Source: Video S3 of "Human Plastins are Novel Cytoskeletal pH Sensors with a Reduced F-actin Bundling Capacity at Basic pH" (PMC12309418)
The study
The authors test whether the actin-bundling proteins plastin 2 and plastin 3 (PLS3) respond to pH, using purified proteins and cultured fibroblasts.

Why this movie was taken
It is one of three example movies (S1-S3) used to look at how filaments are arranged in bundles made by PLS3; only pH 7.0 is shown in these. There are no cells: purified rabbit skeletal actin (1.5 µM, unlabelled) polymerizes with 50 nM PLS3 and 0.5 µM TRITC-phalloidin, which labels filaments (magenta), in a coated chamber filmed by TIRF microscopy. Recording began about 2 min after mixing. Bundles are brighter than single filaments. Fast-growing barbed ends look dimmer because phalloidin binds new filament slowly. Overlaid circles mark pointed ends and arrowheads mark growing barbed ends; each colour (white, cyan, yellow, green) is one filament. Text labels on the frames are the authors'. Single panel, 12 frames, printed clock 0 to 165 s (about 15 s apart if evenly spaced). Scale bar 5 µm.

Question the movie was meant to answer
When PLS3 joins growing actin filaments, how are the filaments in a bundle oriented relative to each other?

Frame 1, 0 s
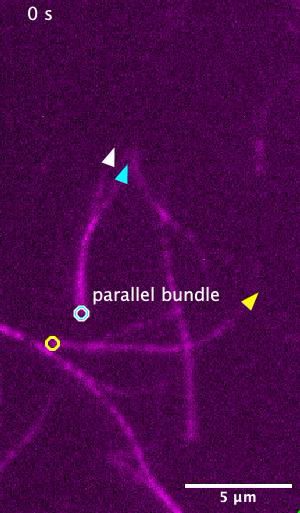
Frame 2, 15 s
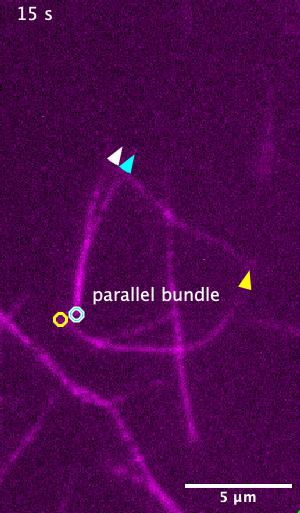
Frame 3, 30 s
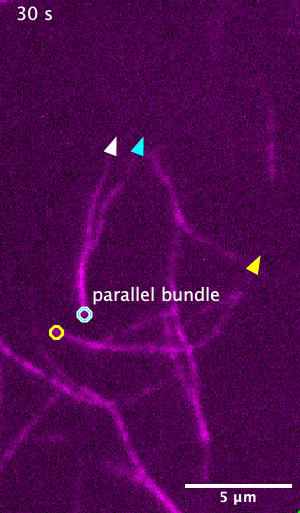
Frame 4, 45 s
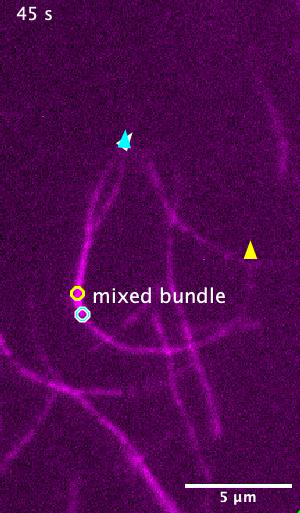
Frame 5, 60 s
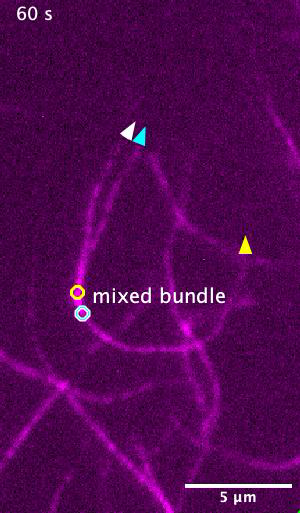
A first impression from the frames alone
A steep-angle crossing acts as a hinge for the whole movie without zippering. Frames: the bright crossing stays within roughly 0.5-0.8 µm in all 12 frames, while one strand's upper-left free end swings by about 2 µm and the other strand's upper part splays. The distance from that free end to the crossing stays near 3 µm, and the other strand's lower end stays about 10 µm away, so the same points on both filaments seem to remain together. Known: in cryo-EM cited in the notes, T-plastin mainly bridges filaments that deviate only modestly from collinear. Inference: PLS3 may also make long-lived, steep-angle pivots that hold without leading to alignment. The notes treat neighbour contacts as transient; this one appears permanent. Shared surface sticking or simple topological crossing is the main alternative.

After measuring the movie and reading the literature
A steep actin crossing persists; its cause unproven
Two actin filaments stay crossed at a steep angle for the whole 165-second film while one free end swings, but one of them also behaves as if held at a point 3 µm away, and without a plastin-free film nothing shows that plastin makes the pivot.

The decisive comparisons do not exist: no movie lacks plastin 3 (PLS3) and PLS3 is unlabelled. My own test of whether the two filaments move together was inconclusive. What follows concerns one crossing in one movie.

The description is right. The crossing is visible in 12 of 12 frames and wanders by at most 0.80 µm, while the free end of strand A swings 2.4 µm. Length from A's end to the crossing is 3.10 +/- 0.29 µm, and from strand B's lower end 10.49 +/- 0.15 µm, without trend. The angle stays at 42-76 degrees. Two corrections: B's upper arm is new growth, absent in frames 1-3, and a short overlap may form in frames 3 and 5. A neighbouring strand at a shallow angle does merge onto B by frame 7 (one strand, by eye), so alignment can occur in this field.

The mechanism is untested, and several measurements go against a fixed hinge. B is quietest not at the crossing but about 3 µm below it, moving only 0.02 µm (SD), with no partner strand visible there. I infer a surface attachment. The crossing is no brighter than simple overlap once both arms are bright. Of three steep crossings measured, all persist, but only this one keeps both lengths constant throughout: the yellow filament's crossing of B shifts by about 0.5 µm, and one in Video S1 changes from 7.2 to 5.9 µm while staying in place. A still crossing need not be a fixed bond. In favour of a contact, A has no hard pin near the crossing and is kinked there in frames 3-6. Sliding below about 0.3 µm would be invisible.

The source paper does not discuss crossings in the passages I found; Figure 1 plots bundle length for selected, well-separated bundles. Its buffer contains 0.6% methylcellulose and its authors discuss adherence; methylcellulose alone can bundle actin, though shown at higher actin. In the nearest paper, T-plastin bridges in bundles deviate from collinear with an SD of 9-14 degrees. Yeast fimbrin leaves bundles in about 43 s, so a single plastin hinge lasting 165 s at these angles would be unusual. Non-aligned meshworks are already proposed for plastins and fimbrin. What is left as new is a single live example of unknown cause.

Verdict: a real persistent crossing, most likely (about 65%) explained by surface attachment and crowding; a PLS3 swivel remains possible (about 30%).

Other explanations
1) PLS3 cross-link(s) acting as a swivel at X, about 30%. For: lengths on both strands constant (1 of 3 crossings), A's flat minimum of movement lies 0-1.4 µm right of X, kink, PLS3 present. Against: 42-76 deg is far outside plastin bridges measured in bundles (splay/skew SD 9-14 deg, means within 9 deg of collinear; those particles were selected as bundles); yeast fimbrin leaves bundles at 0.023/s, about 43 s, so rebinding or several molecules would be needed (inference); B's node is not at X; S1's crossing changes length by 1.3 µm and yellow x B by about 0.5 µm; no excess brightness. Co-motion inconclusive: A columns versus B rows r -0.23 to 0.08, p>0.4; against X's own x-position r -0.40 to 0.55, p at least 0.06; a local-line version r=-0.60, p=0.048 (B at y=250) and -0.47, p=0.11 (y=260), contaminated by A's rotation.
2) Sub-case of the 65%: both filaments surface-held near X, about 25%. For: B has a node. Against: X moves up to 0.54 µm in 15 s and A has no hard pin.
3) Sub-case of the 65%: free overlap, able to slide, about 40%. For: X's SD of 0.24 µm would be hidden in the 0.29 µm length error. Against: A-end length varies only 2.83-3.19 µm in frames 7-12.
4) Early T-contact or unresolved third filament, about 4%. For: frames 1-3. Against: B grows past A later.
5) Drift, repeated frames or overlay artefact, about 1%.

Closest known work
Nearest: PMC9478642 (opened), T-plastin cryo-EM: parallel bridges near collinear, antiparallel shifted and broad (skew mean 9, SD 14.2 deg), and a suggestion that antiparallel bridges disfavour collinearity in mesh-like networks. Same: plastin need not align filaments exactly. Left as new: one live crossing at 42-76 deg lasting 165 s, cause unknown.
PMC5993335 (opened): model of fimbrin-like cross-links; short filaments form meshworks, long ones align. Differs: 81-216 nm filaments; goes against lasting misalignment of long ones.
PMC6557641 (opened): fimbrin TIRF and off-rates; no crossing analysis in passages read.
PMC2443286 (opened): methylcellulose bundles actin alone; supports the ordinary rival.
PMC10046292 (opened): review; low bundler:actin ratio favours meshes (alpha-actinin, filamin).
PMC7244493 (opened): PLS3 mutants; TIRF passages are in cells.
Searches match titles and abstracts only, so a reported crossing in a paper's body could be missed.

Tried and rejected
Co-motion of A with B: inconclusive. Direction of X's motion (slope 0.11) looked like A carried by B, not used because A rotates. Fluctuation minimum at X: not found for B (node 3 µm away); broad and flat for A. Brightness excess at X: additive overlap once arms are bright. S1 as a repeat: length changes by 1.3 µm, with the caveat that the strand is partly bundled with another in frames 9-16. Yellow x B as a second clean fixed point: yellow length shifts about 0.5 µm, and constancy afterwards is expected because its end is then bundled. Not run: measured crossings in S4/S5, too dense for tracing free ends reliably.

